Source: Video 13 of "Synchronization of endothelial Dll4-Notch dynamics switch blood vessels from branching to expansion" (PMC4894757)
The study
The authors follow expression of the Notch ligand Dll4 in mouse endothelial cells, using fluorescent reporters in sprouting assays and in mice, and compare different Vegf levels and Dll4 gene copy numbers.

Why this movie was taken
It is an additional time-lapse example of the 7Dll4-dVenus line at normal Vegf (50 ng/ml). Embryoid bodies made from mouse embryonic stem cells sprout in a collagen I gel. The cells carry multiple extra Dll4 transgene copies, each linked to dVenus, a destabilised yellow fluorescent protein (half-life about 15 min) that reports Dll4 expression. Colour is a heatmap of dVenus intensity (colour bar at lower right), not several markers. Confocal stacks of 40-60 slices were taken every 30 min. Scale bar 20 µm. The first frame shows the signal alone; the last adds a grey sphere and a coloured track line. In the paper, a 10 µm sphere at the sprout tip is used to follow its displacement; the track's colour code is not explained. The printed clock reads zero in both first and last frames, so the sequence probably restarts or rewinds (unsure).

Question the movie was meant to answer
How does the Dll4 reporter signal vary over time and between neighbouring parts of the sprout, and how does the sprout tip move?

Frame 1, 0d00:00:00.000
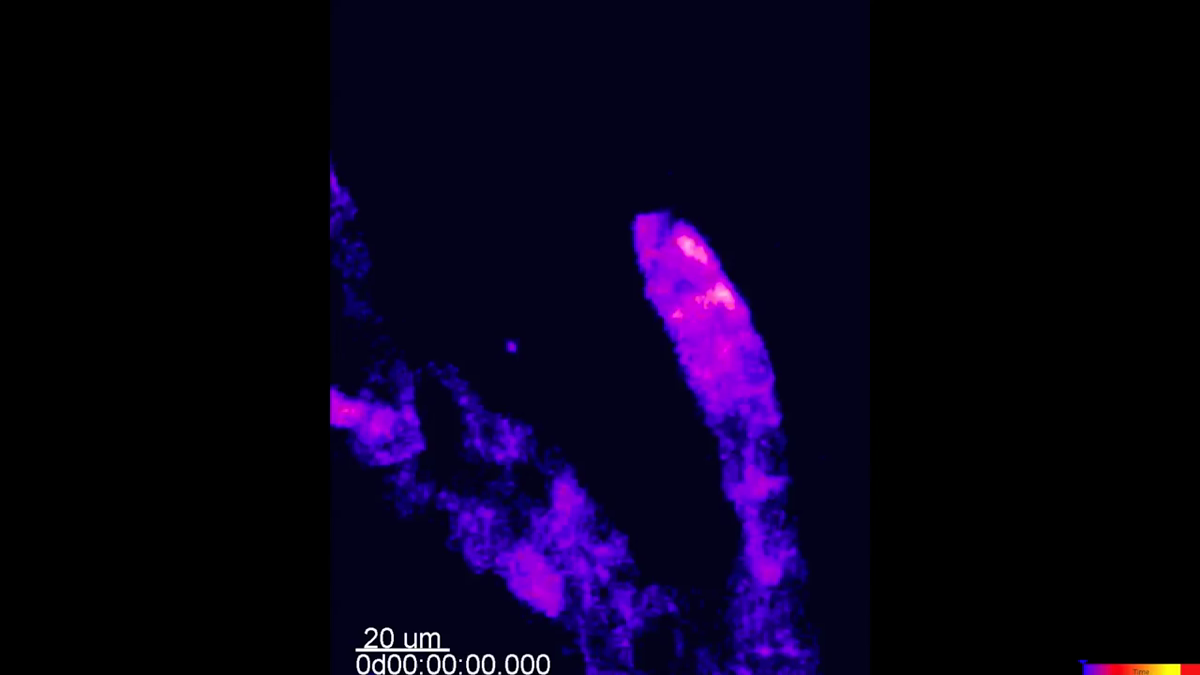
Endothelial cells from a mouse embryoid body are sprouting into collagen, and this sprout expresses Dll4 most strongly in its distal part. In other sprouting models, Vegf acting through Vegfr2 raises Dll4; Dll4 then activates Notch in touching neighbours, which lowers their Vegf responsiveness and Dll4. This feedback helps separate leading tip cells from following stalk cells, though cells can exchange these roles. Here, extra Dll4 copies should strengthen the inhibition, and the movie asks how expression then varies over time and between neighbours, and how the tip moves. Because dVenus decays with a half-life of about 15 min, the signal reflects recent expression, so a fall in expression should be visible within a frame or two.

At the start, the distal 45-50 µm forms a nearly continuous dVenus-positive region containing two brighter patches near the tip, while the stalk behind is weaker and patchy. This fits a tip-biased Dll4 pattern, but the high region may span more than one cell, since no borders are marked. The cleft at the very tip could separate two cells or two protrusions. The adjacent endothelial structures also express the reporter unevenly, mostly at lower levels. One frame cannot show whether any of these differences are stable or fluctuating.

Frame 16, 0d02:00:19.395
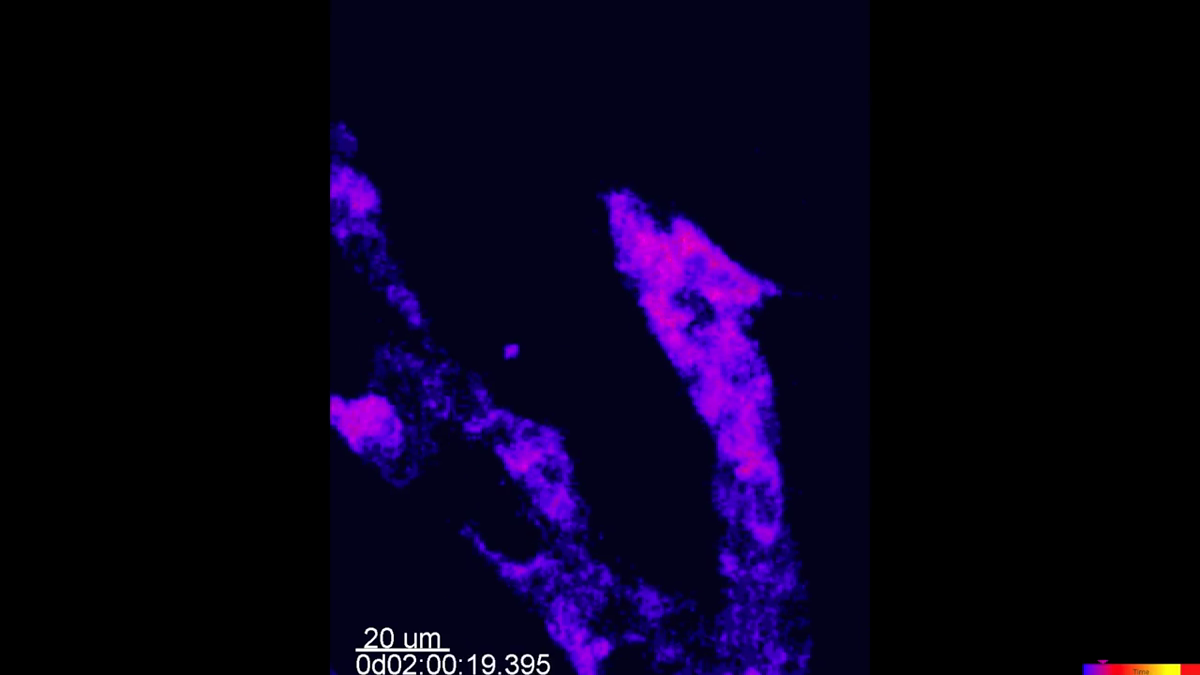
The sprout's strongest Dll4 expression declines while moderately expressing cells appear to move up from the stalk, levelling differences within the distal sprout. The two bright dVenus patches near the tip fade within about 70 min, several reporter half-lives, so Dll4 expression there has probably fallen without switching off. General bleaching is a weak explanation, because the neighbouring endothelial structures keep the same average brightness. The moderately bright region lengthens rearward from about 50 to 65 µm, but two patches in the stalk shift about 5-10 µm forward and begin to merge with it. So much of the apparent spread is probably followers moving forward, although some may also be raising Dll4; without borders I cannot separate these.

The tip meanwhile remodels: one lobe advances 7-8 µm and the cleft widens, then a side protrusion appears after about 70 min and ends in a thin, filopodium-like process. So the sprout is probing more than one direction even as peak Dll4 drops. The dark gap opening behind the tip could be a nucleus, vacuole, lumen or intercellular space. Neighbouring endothelial cells also rearrange, thinning into strands.

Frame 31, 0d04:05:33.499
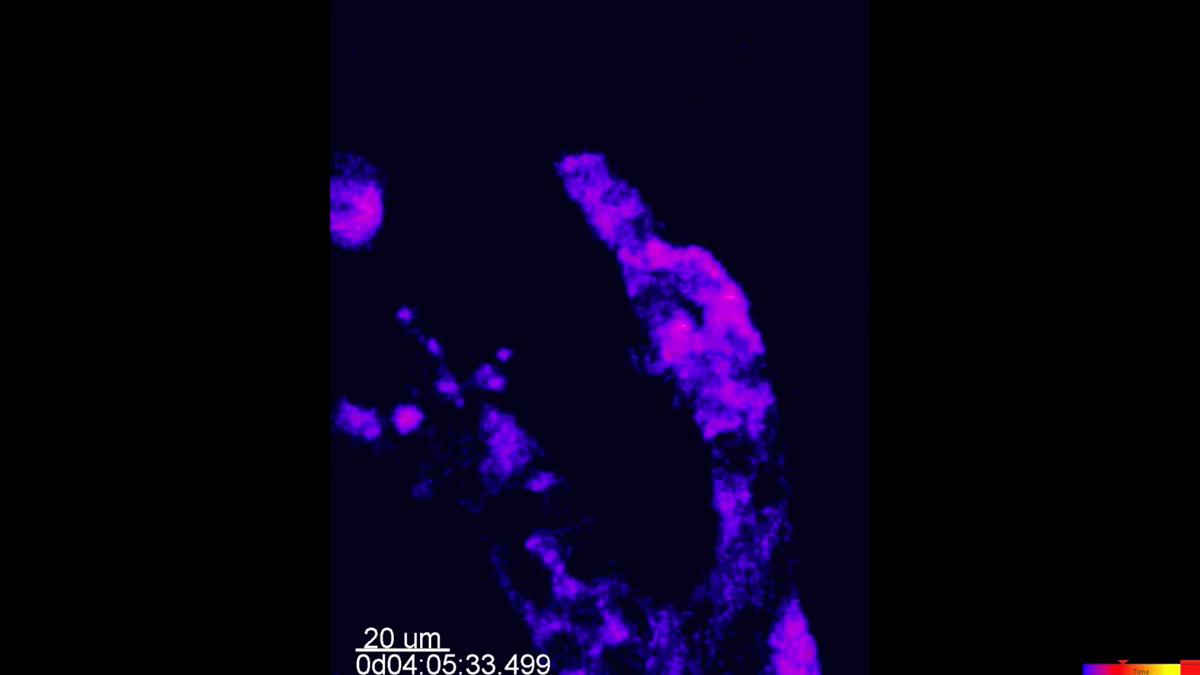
The sprout splits its leading roles: one lobe extends while its neighbour withdraws and raises Dll4. The leading process advances about 10 µm by roughly 3 h 15 min, then nearly stalls. The side protrusion retracts between 2 h 25 and 2 h 50 and rounds into a lobe that holds the strongest dVenus signal until about 3 h 40, then dims slightly. Compaction could concentrate reporter there, but with a 15 min half-life, sustained brightness needs continuing synthesis. The most advanced part is therefore not the highest Dll4 expresser, and if the lobes are separate cells, they may be competing through Notch.

Behind the lobes, expressing stalk cells probably move up: the rear edge of the bright region advances roughly 25-30 µm by 3 h 40 in successive steps, leaving an abrupt step to a dim stalk. Falling Dll4 at the rear could contribute. A brighter domain then appears at the sprout base, either newly expressing or moving into view. The dark gap persists, making a brief vacuole less likely. Neighbouring endothelial strands break into rounded pieces, suggesting retraction or perhaps cell death.

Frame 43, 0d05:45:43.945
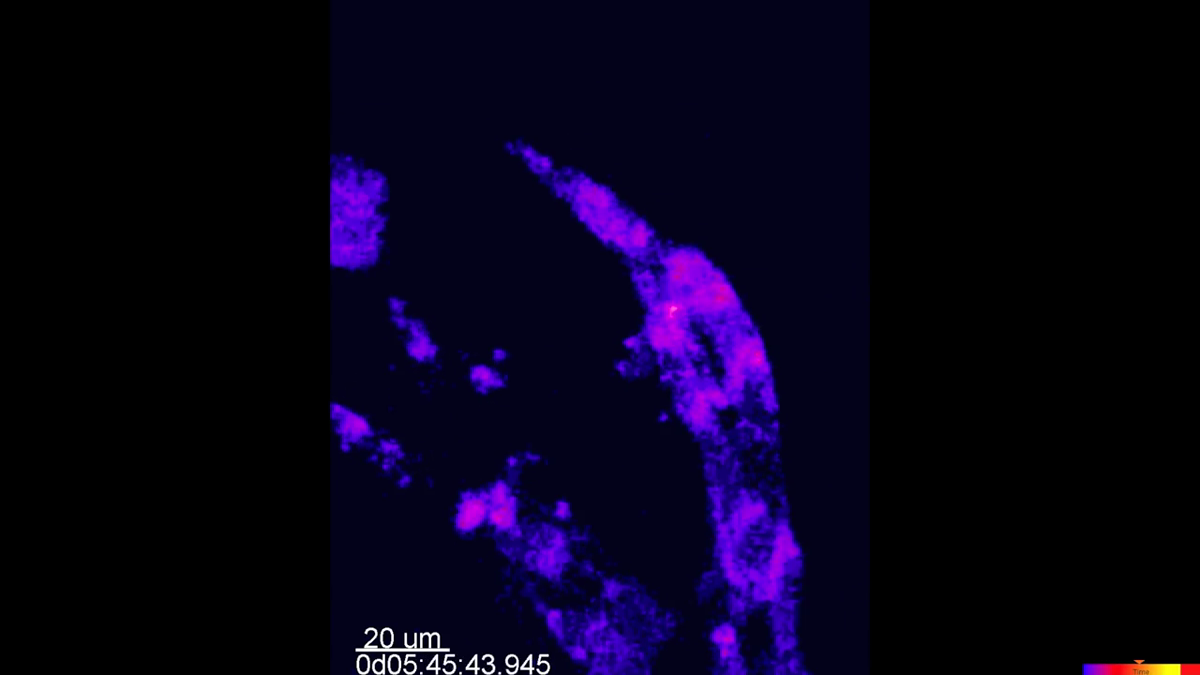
The leading endothelial cell resumes its advance while the cells behind keep the higher Dll4 expression. The tip moves about 11 µm at a steady 3-4 µm per 25 min until 5 h 20, then stalls as it tapers to a thin, dim process. A dVenus-poor neck separates leader from followers around 4 h 30 to 4 h 55, supporting the idea that they are different cells. Peak expression among the followers shifts first to the outer flank, then by 5 h 45 returns to the shoulder and inner side, so no position stays dominant, as unsettled Notch competition might predict.

The dark gap becomes a slit between two parallel strands, fitting side-by-side cells or a lumen. The front of the base domain reaches some 20 µm into the dim stalk, and by 5 h 45 its rear has moved up too, so migration is likelier than new expression alone.

One rounded neighbouring body travels about 23 µm toward the base, still bright after several reporter half-lives, favouring retraction over death for that piece.

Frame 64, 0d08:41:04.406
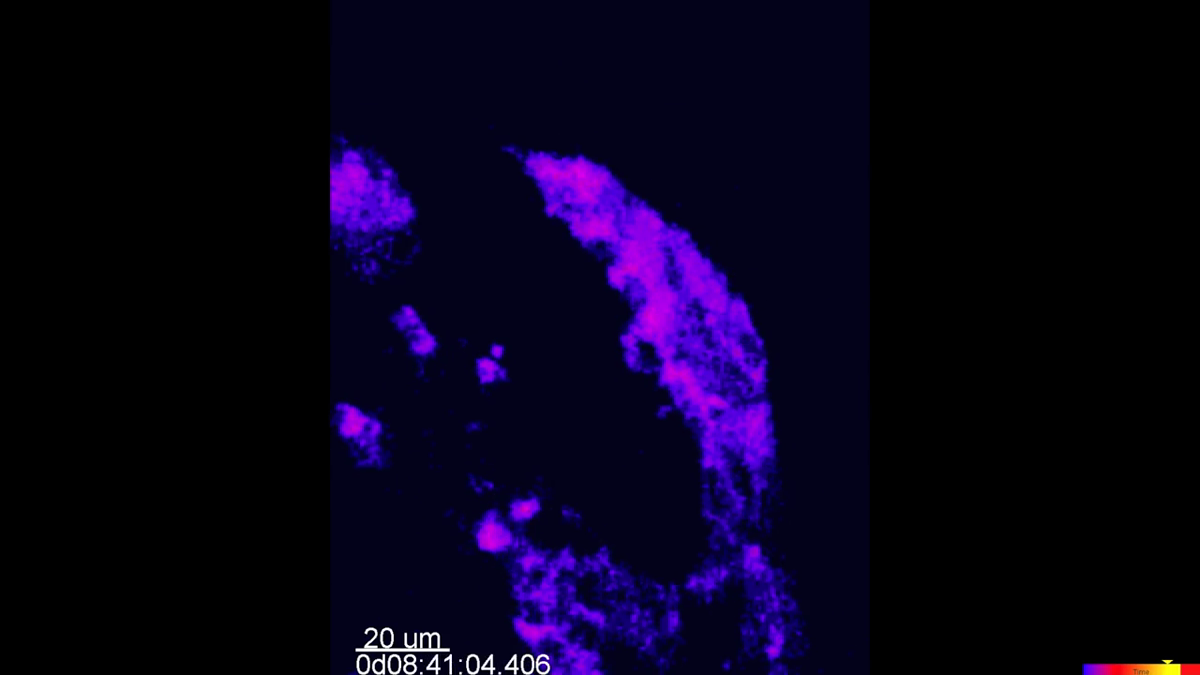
The leader withdraws, and the distal sprout regroups before pushing out again. The tip pulls back roughly 12-14 µm by 7 h, pauses, then recovers nearly all of it by 8 h 41 as a broad wedge. Nearby rounded bodies barely move, arguing against drift, and the sprout thickens as the thin process goes, favouring retraction over reporter loss alone.

The dVenus-poor junction between leader and followers largely fills by about 6 h 10, and Dll4 expression becomes more even, with the front now matching the region behind. Followers may have moved up beside the leader, or the leader may have raised its own Dll4; a role exchange is possible but unproven. The dark slit shrinks by about 6 h 35, but a dim core is visible again by 7 h 50, so a nucleus or changing lumen remains possible.

The base domain keeps moving forward: its outer strand travels about 35 µm from 5 h 45 to 7 h 50 and joins the followers' outer flank. It leaves a narrow, dim stalk that almost loses visible continuity near 7 h 25. A second bright body moves up about 20 µm behind it between 7 h and 7 h 50, then dims. The sprout is therefore probably being supplied with expressing cells from its base even while its tip retreats. A neighbouring strand then approaches the base, perhaps to make contact.

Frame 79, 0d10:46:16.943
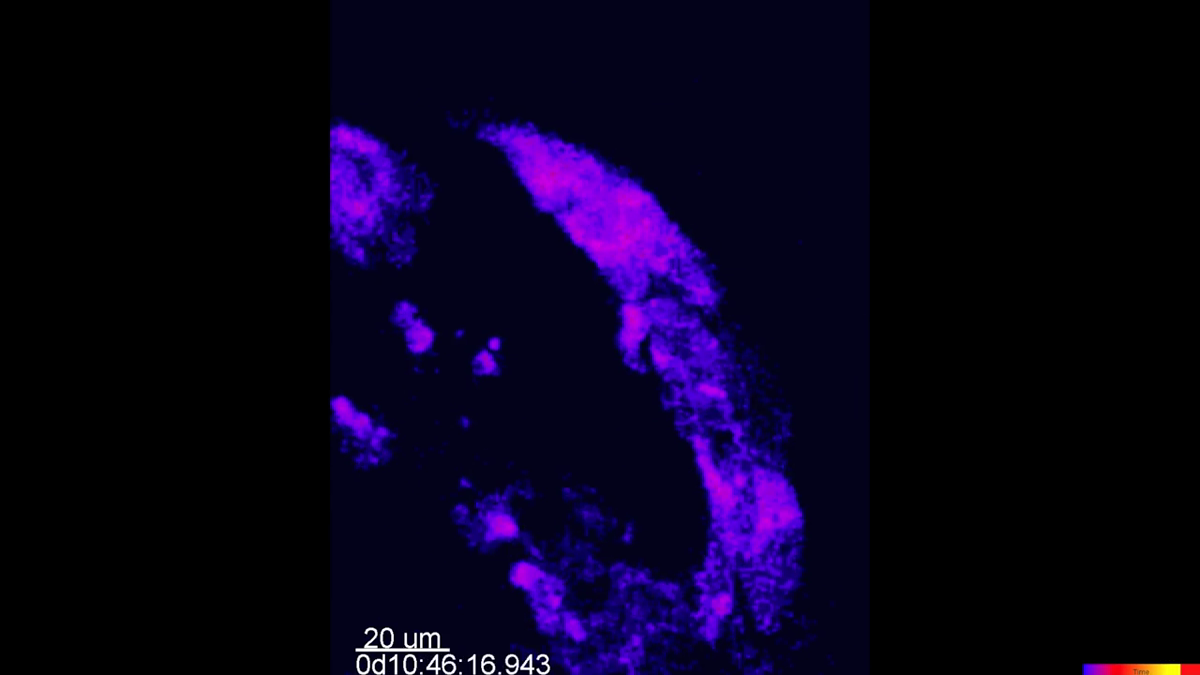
The sprout is advancing again at its front while cells in the stalk appear to move in opposite directions. The tip slips back about 2 µm by 9 h 30, then gains 8-9 µm behind a faint, thin process. The leading 50-60 µm becomes a compact domain of fairly even Dll4 expression, with a dimmer zone behind it from about 9 h 30. Unlike the earlier advance behind a dim leader, front and Dll4-rich region now coincide, fitting changed roles or a new arrangement of cells.

On the inner shoulder, a small dVenus peak is strongest from about 9 h to 10 h, then dims but persists: a local rise in Dll4 away from the advancing front.

A bright body enters at the base and travels about 25-30 µm forward along the outer stalk, staying bright, so migration is likelier than new expression. An inner bright patch meanwhile shifts rearward until the two lie side by side. In aortic explant sprouts, endothelial cells also move forward and turn back toward the base (PMC6594931); here, changing expression could mimic the rearward shift.

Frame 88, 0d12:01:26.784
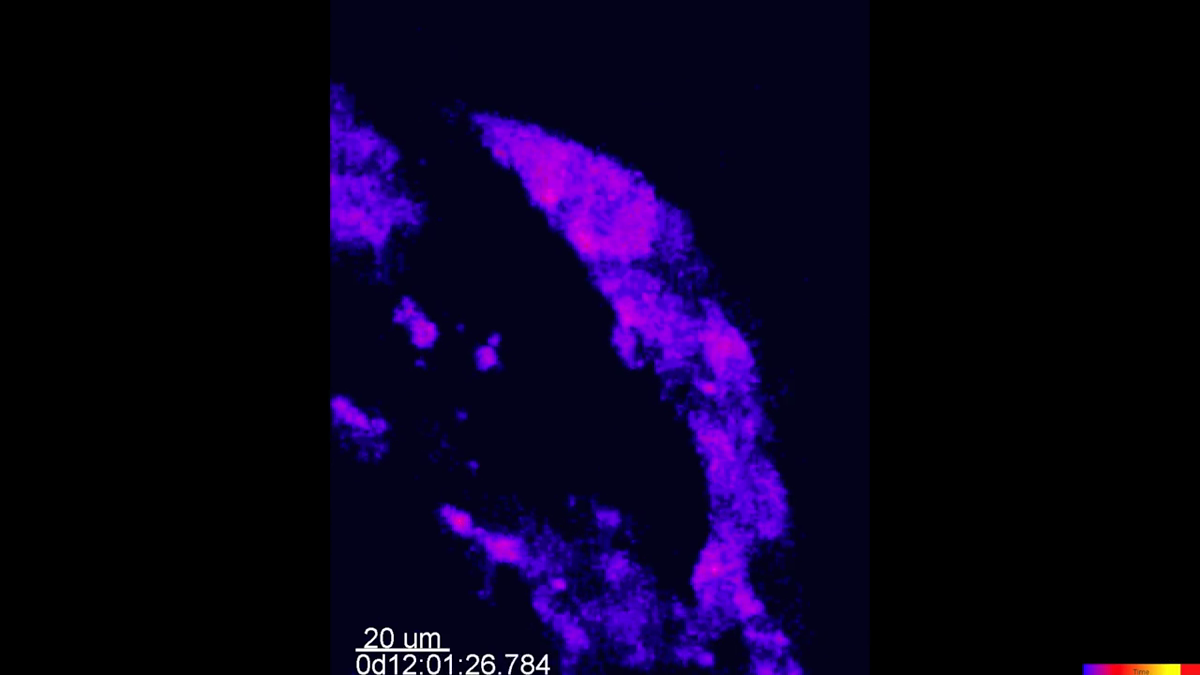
A bright cell or group continues up the outer stalk, so the stalk's Dll4 pattern is probably being rearranged partly by cell movement. The outer body noted earlier travels about 35 µm further toward the tip, slowing from about 13 to 9 µm per 25 min as it nears the leading domain. It passes the inner bright patch, which sharpens by 11 h 11. Bright signal on the inner side then lies some 20 µm further back by 12 h. That would fit true two-way movement, but by 11 h 36 a dimmer patch also remains near the old position, so one cell may be dimming while another brightens.

The leading domain shortens from about 60 to 45-50 µm and thickens while the tip gains only 3-5 µm. Its trailing flank dims by 11 h 36, so the leaders may be drawing up their rear or lowering Dll4 there. The arriving cell could later compete for the tip, but has not reached it.

At the base, two bright neighbouring bodies become linked and move outward about 5-9 µm, possibly starting a protrusion.

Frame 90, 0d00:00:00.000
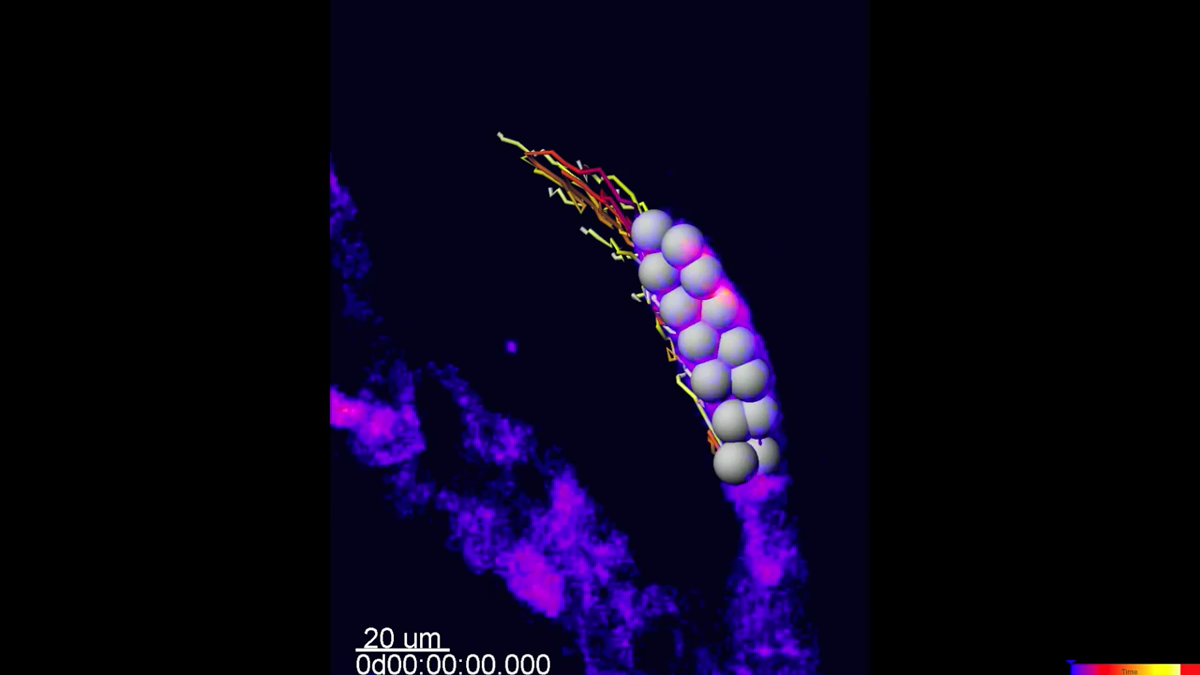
The sprout has not shrunk back. The clock and every neighbouring endothelial structure are at their starting state, so this is the first time point again with the analysis overlaid, and it shows no new Dll4 expression.

About fourteen 10 µm spheres cover the distal sprout, including several regions behind the tip. Their even packing suggests they sample regions rather than mark individual cells, so the tracks do not settle where one cell ends. The bar reads "Time", so track colours probably run from early to late.

On that reading, the distal tracks support a tip that advances early, doubles back and pushes out again late, ending roughly 35-40 µm ahead, or about 3 µm per hour net. Regions further back show shorter visible paths, with one late run forward of roughly 15-20 µm. This fits the tip remodelling while the stalk moves less, but the spheres hide much of the stalk, so two-way cell movement there remains unproven.

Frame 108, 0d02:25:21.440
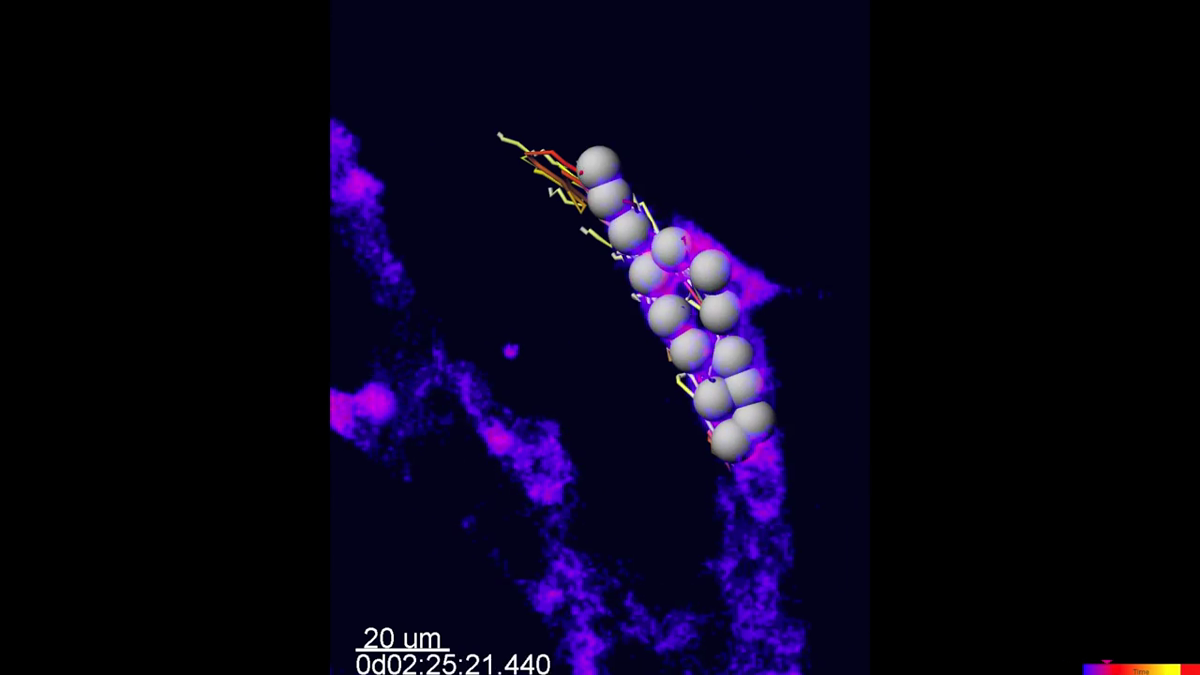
The replay repeats the first 2 h 25 min, so these are events already described, now measured: one part of the leading edge pushes ahead while its neighbour stays put. The tip sphere hardly moves for 20 min, creeps to roughly 10 µm by 2 h, then jumps about 8 µm in the next 25 min. That uneven pace fits protrusion in bursts. The most distal sphere on the outer side shifts only a few µm, so the two separate from about 7 to over 20 µm, with the distal inner spheres drawn into single file. This suggests local stretching or cells sliding past one another, because the rearmost spheres advance only about 5-8 µm.

The side protrusion lies mostly outside the spheres, so the tracks underreport that second direction of probing. The marker on the bar moves with the clock, strengthening the reading that track colour encodes time. The spheres cover too much of the leader to judge its Dll4 again.

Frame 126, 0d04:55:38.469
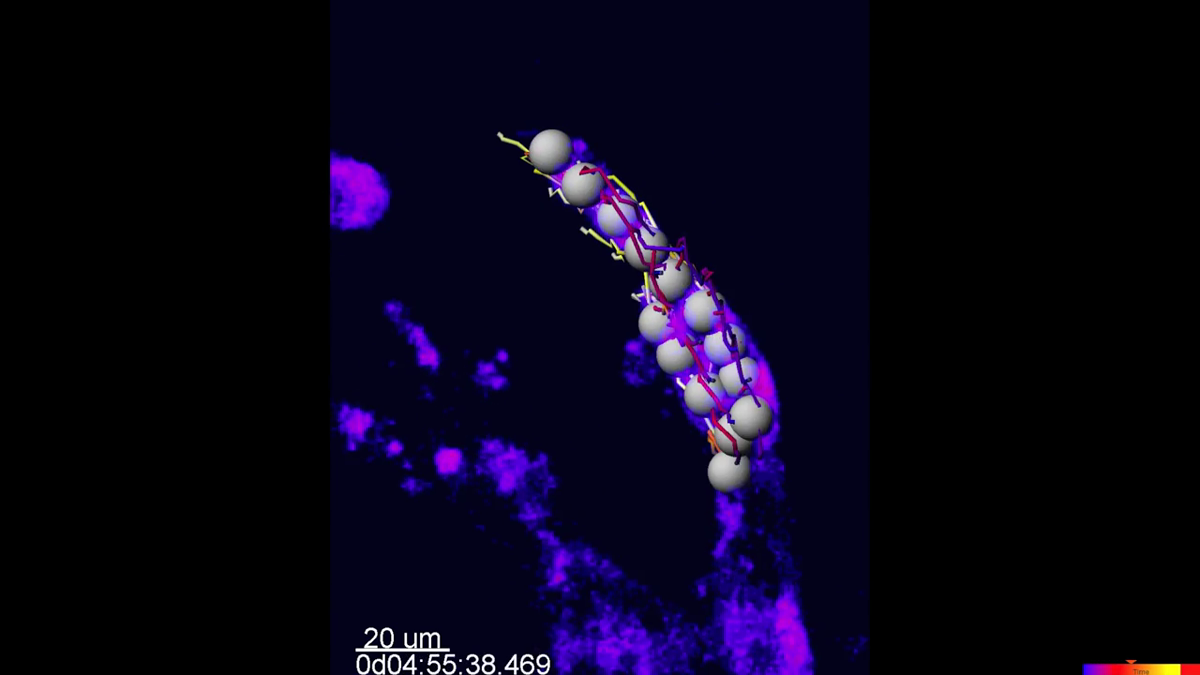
The leading and trailing parts of the sprout now move apart: the front extends while the outer part behind it slips rearward. The tip sphere gains about 4 µm by 2 h 50, gives back 2-3 µm by 3 h 40, then advances about 4 µm every 25 min, netting roughly 11 µm. The early stall noted before was therefore partly a small retreat, fitting cycles of protrusion and retraction.

As the side protrusion withdraws, the distal outer sphere drops back about 7 µm and falls into line with the others, leaving five in single file behind the tip. The dVenus peak on the outer flank also moves roughly 20 µm rearward, fastest after 4 h 05. Cell retraction or sliding probably contributes to this shift, though a new Dll4 peak further back could add to it. Near 4 h 55, a rear sphere moves about 7 µm into the dim, narrow stalk, consistent with two-way movement. The spheres look alike and may be re-linked, so these paths cannot establish single-cell migration.

